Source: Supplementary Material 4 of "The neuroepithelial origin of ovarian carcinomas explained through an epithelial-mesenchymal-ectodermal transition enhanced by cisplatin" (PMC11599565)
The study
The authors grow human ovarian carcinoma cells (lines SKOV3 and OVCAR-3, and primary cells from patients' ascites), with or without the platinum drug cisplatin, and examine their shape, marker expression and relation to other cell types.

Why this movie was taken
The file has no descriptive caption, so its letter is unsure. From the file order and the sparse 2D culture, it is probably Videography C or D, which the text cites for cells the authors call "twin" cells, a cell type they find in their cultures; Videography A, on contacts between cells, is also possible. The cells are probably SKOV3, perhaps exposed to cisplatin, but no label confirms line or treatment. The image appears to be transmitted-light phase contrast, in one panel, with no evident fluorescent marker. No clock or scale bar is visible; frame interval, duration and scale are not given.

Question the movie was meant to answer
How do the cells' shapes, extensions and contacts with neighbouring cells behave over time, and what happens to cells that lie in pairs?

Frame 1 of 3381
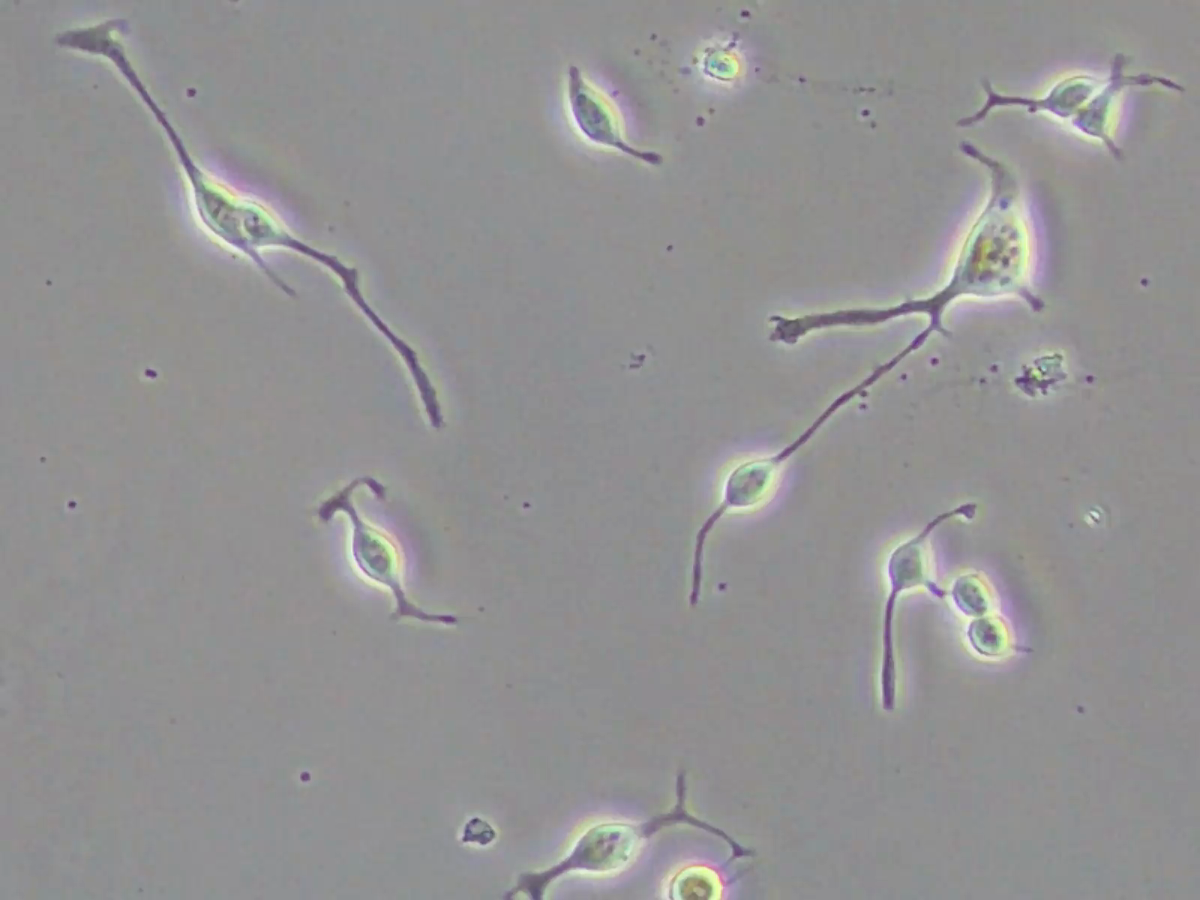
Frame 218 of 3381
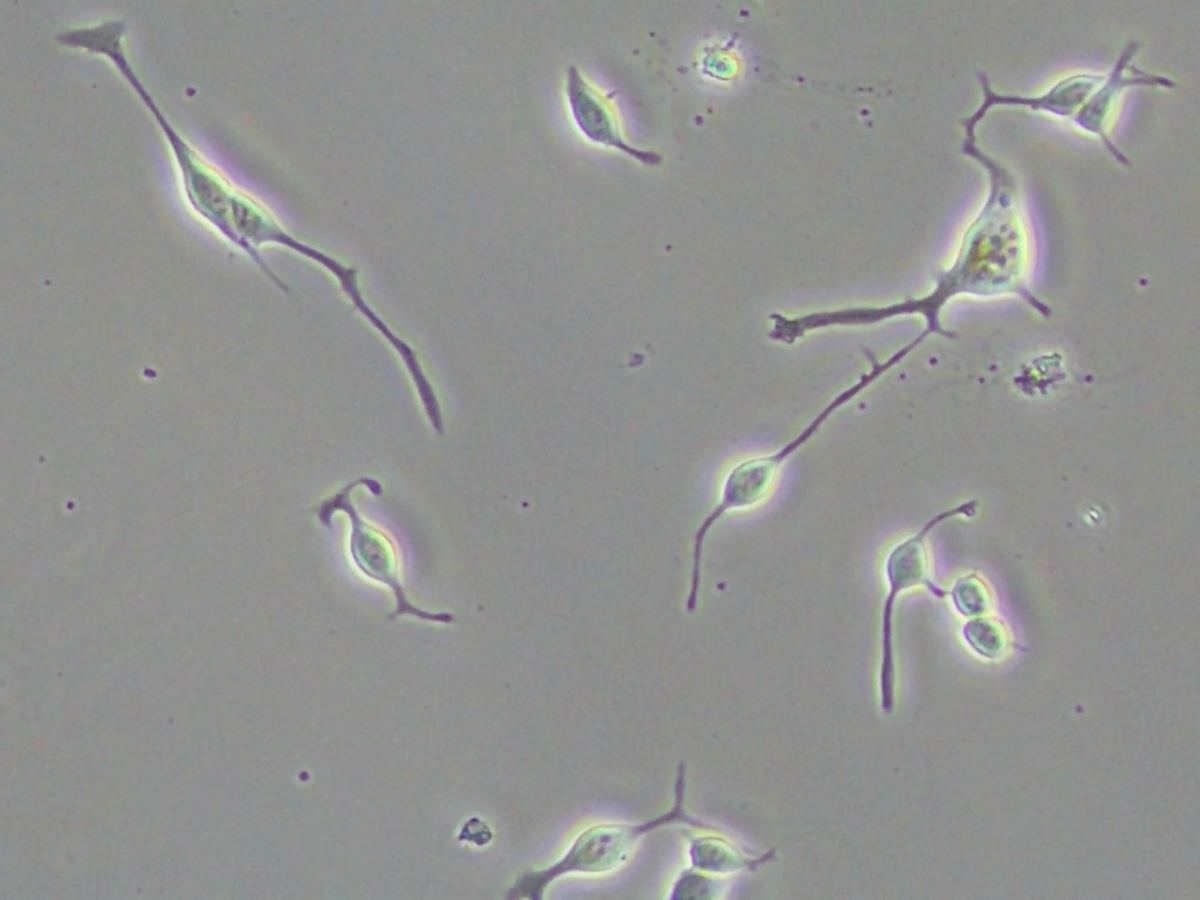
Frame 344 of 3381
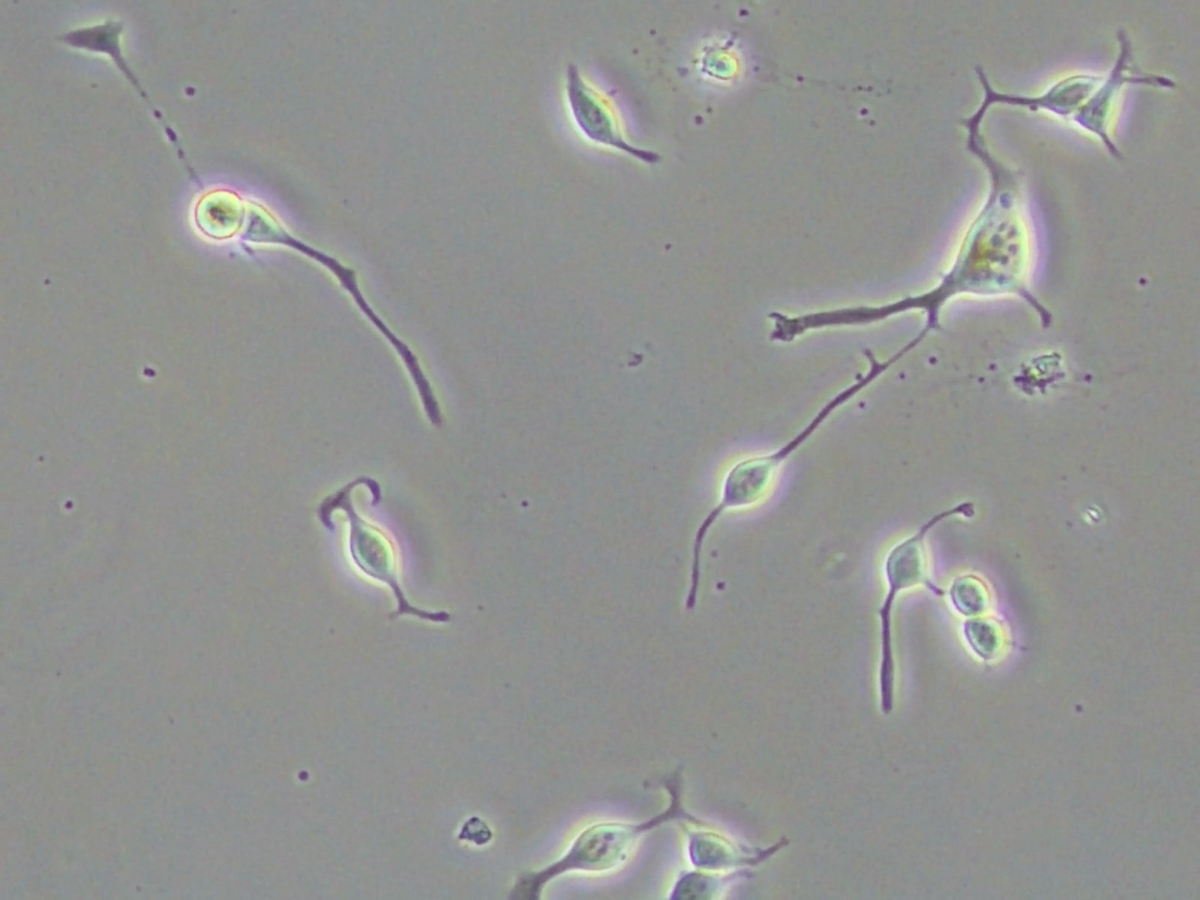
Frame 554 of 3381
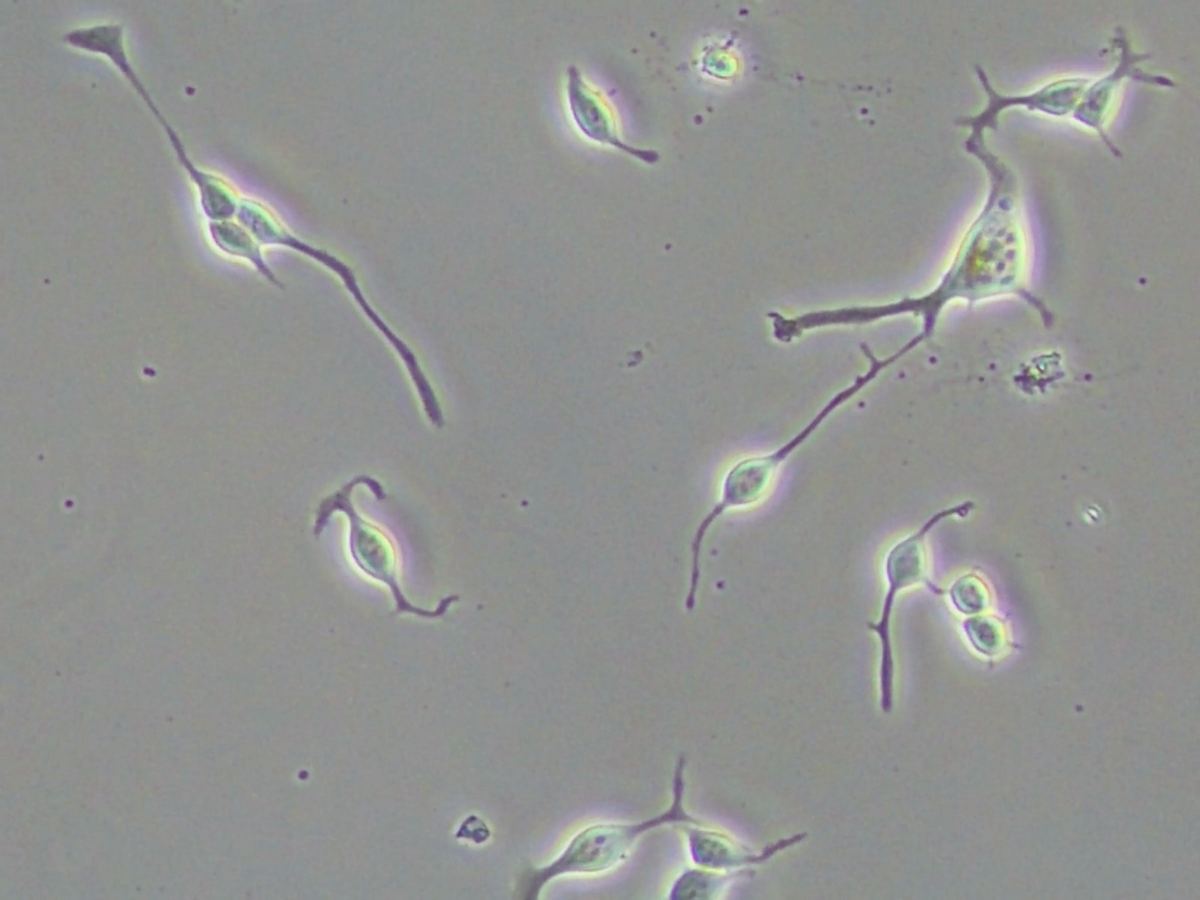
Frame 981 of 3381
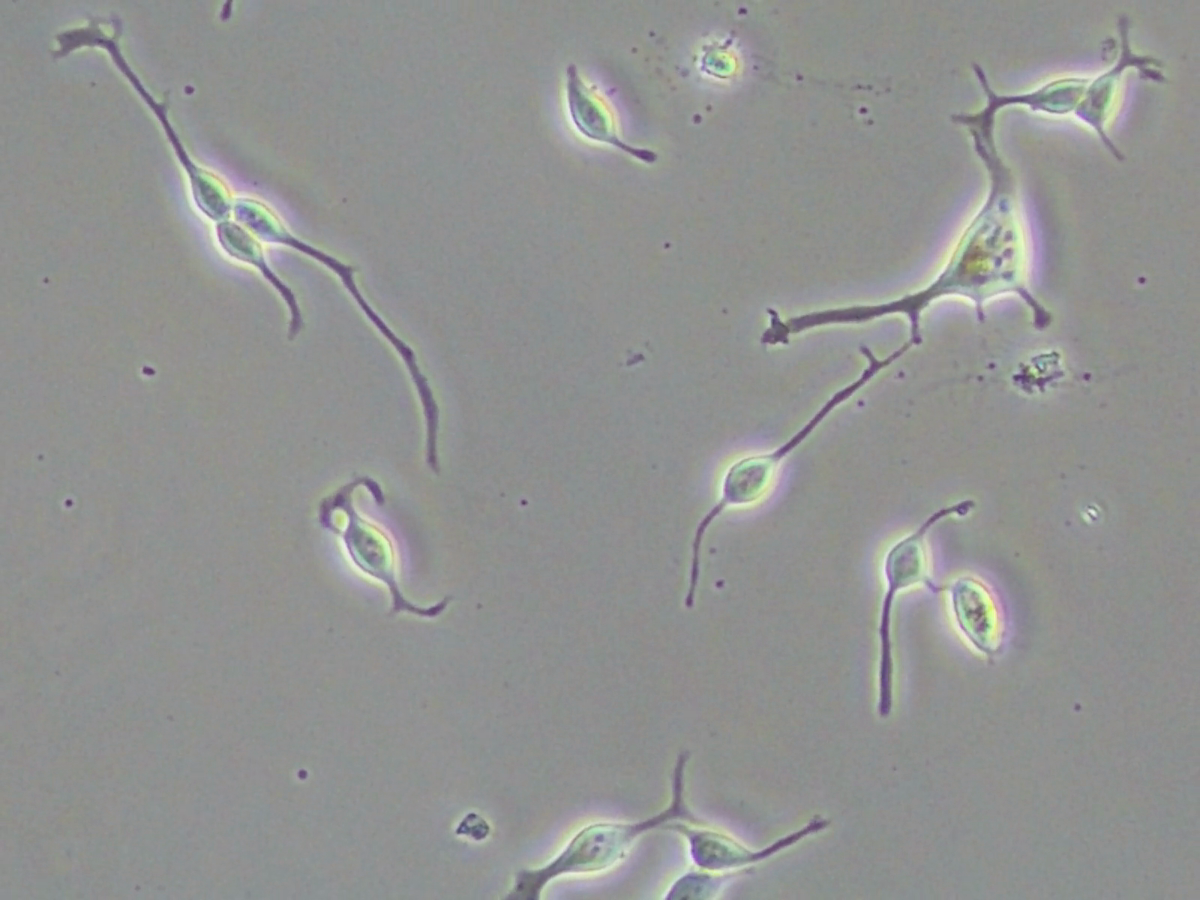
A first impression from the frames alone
Two sisters each inherit one end of the mother's bipolar shape through surviving tethers. Seen: as the mother rounds, her long arm drains to a beaded thread and the spike beneath the pair fades. After division the upper body refills the thread to the old fan, and the lower body regrows a pointed process along the spike's line. Known: daughters of other adherent cells respread along retraction fibres. Inference: the tethers divide one mother's polarity between her daughters, so each starts with a different, pre-formed arm. This is one division, and the spike's ownership is inferred from its fading in step with rounding.

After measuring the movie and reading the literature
Sister cells regrow along their mother's leftover threads
In both fully visible divisions of long-armed ovarian cancer cells, the mother's arms shrank to thin threads as she rounded up, and each of the two daughters then regrew an arm along a different one of those threads.

The decisive tests, a membrane label and cutting a tether, cannot be done on these films, so what guides the regrowth is untested. What can be seen is clear. In 2 of 2 completely visible divisions, each daughter regrew an arm along a different trace left by the mother's arms.

In the main movie a two-armed cell, lying against a partner, rounds at frames 253-277. Its upper arm drains to a beaded thread and its opposite spike to a faint line. In mitosis the thread keeps about 38% of its darkness and the spike stays about five standard deviations below background; both then refill. Arms return to 236-241 and 48-52 degrees, against 235-238 and 49-51 before. Drift is 1-2 pixels and no decoded frames repeat.

Some measurements complicate a simple story. The daughters separate almost at right angles to the tethers (hand-read centres). The upper daughter first blebs off the line while the thread's near end is forked, then meets it and partly withdraws before refilling. The regrown spike is 2-3 pixels off its old line, and one regrown arm in the second movie 4-5 pixels off. Parts of the thread fall to noise, so continuity is not proven.

In MOESM1 an isolated three-armed cell divides. Two arms leave traces deeper in mitosis (-4.0 and -17.0) than any empty direction (-1.1 at most); both regrow, one per daughter. The third falls to -1.4, inside the empty range (to -2.4), and does not regrow. That is a useful internal contrast, but one case, and that arm was the shortest. A division cut by the main movie's edge agrees for its one visible daughter. MOESM3 offers no scorable division, and MOESM2 and MOESM5 cannot test it.

The best explanation is ordinary: retraction fibres, or the adhesion sites they mark, guide respreading. The nearest paper opened, PMC7614879, describes daughters respreading along such fibres to re-occupy the mother's footprint. PMC7619237 concerns elongated cells that keep their shape through mitosis. What is left as new is following single long arms to single daughters in these cells.

It is not shown that polarity is shared out as a rule: one trace each would arise by chance one time in four over two divisions. Spike ownership is well supported but unproven. The source passages found and the six figure files viewed do not report it. This is a real observation and a new case of a known kind.

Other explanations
(a) The MOESM4 spike belonged to the partner cell: about 0.1. For: it emerges near the two cells' boundary. Against: it joins the mother's margin, thins as she rounds, and is refilled by her daughter. Deciding test, a membrane label, not available.
(b) An adhesive or matrix track left on the dish, or free space and the neighbour, steers regrowth without a live tether: about 0.2. For: continuity is not proven, the neighbour blocks one side in MOESM4, and regrown arms are 2-5 px off. Against: the MOESM1 mother is alone, and free space at her third arm was not used. Cutting test not available.
(c) Active division of polarity beyond local capture of the nearest trace: about 0.05-0.1; no evidence.
(d) Drift, focus or splice artefact: below 0.02.
These are not all exclusive: (a) concerns one arm, and (b) overlaps with the best explanation.

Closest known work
Nearest, opened (passages): PMC7614879, Ganguli 2023. Retraction fibres carry a memory of interphase shape and daughters respread along them to re-occupy the mother's footprint; RasV12 severs them. Same: the mechanism class. Left as new: individual long arms followed to individual daughters in ovarian carcinoma cells, including one division across the tether axis and one lost arm not regrown.
Opened (passages): PMC7619237, isomorphic mitosis. Same: long mother shape influences daughters. Different: those cells keep their shape through mitosis; these become round bodies.
Search openings only, not opened: PMC4910015, PMC7521479, retraction or cell axis and spindle orientation; PMC10104879, PMC9106588, adhesion in mitosis.

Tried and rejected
A first kymograph along the upper thread lay off the structure and was redone. Its hard-threshold spike trace read zero in mitosis, but averaging shows a faint line, so 'spike gone' was rejected. The change detector gave mostly edge and interphase events and was used only to find candidates. Ring profiles at radii 100-110 px in MOESM1 left the image and were ignored. In a check SD ratios were misleading because flank noise was very small (-11 for the absent third arm), so depths were compared with empty directions instead. MOESM3 cells were rejected as negative controls because they fragment or are cut by the edge. Searches on basal-process splitting and on process retention in dividing neural or glial cells gave no closer case. One script returned no output and was rerun.

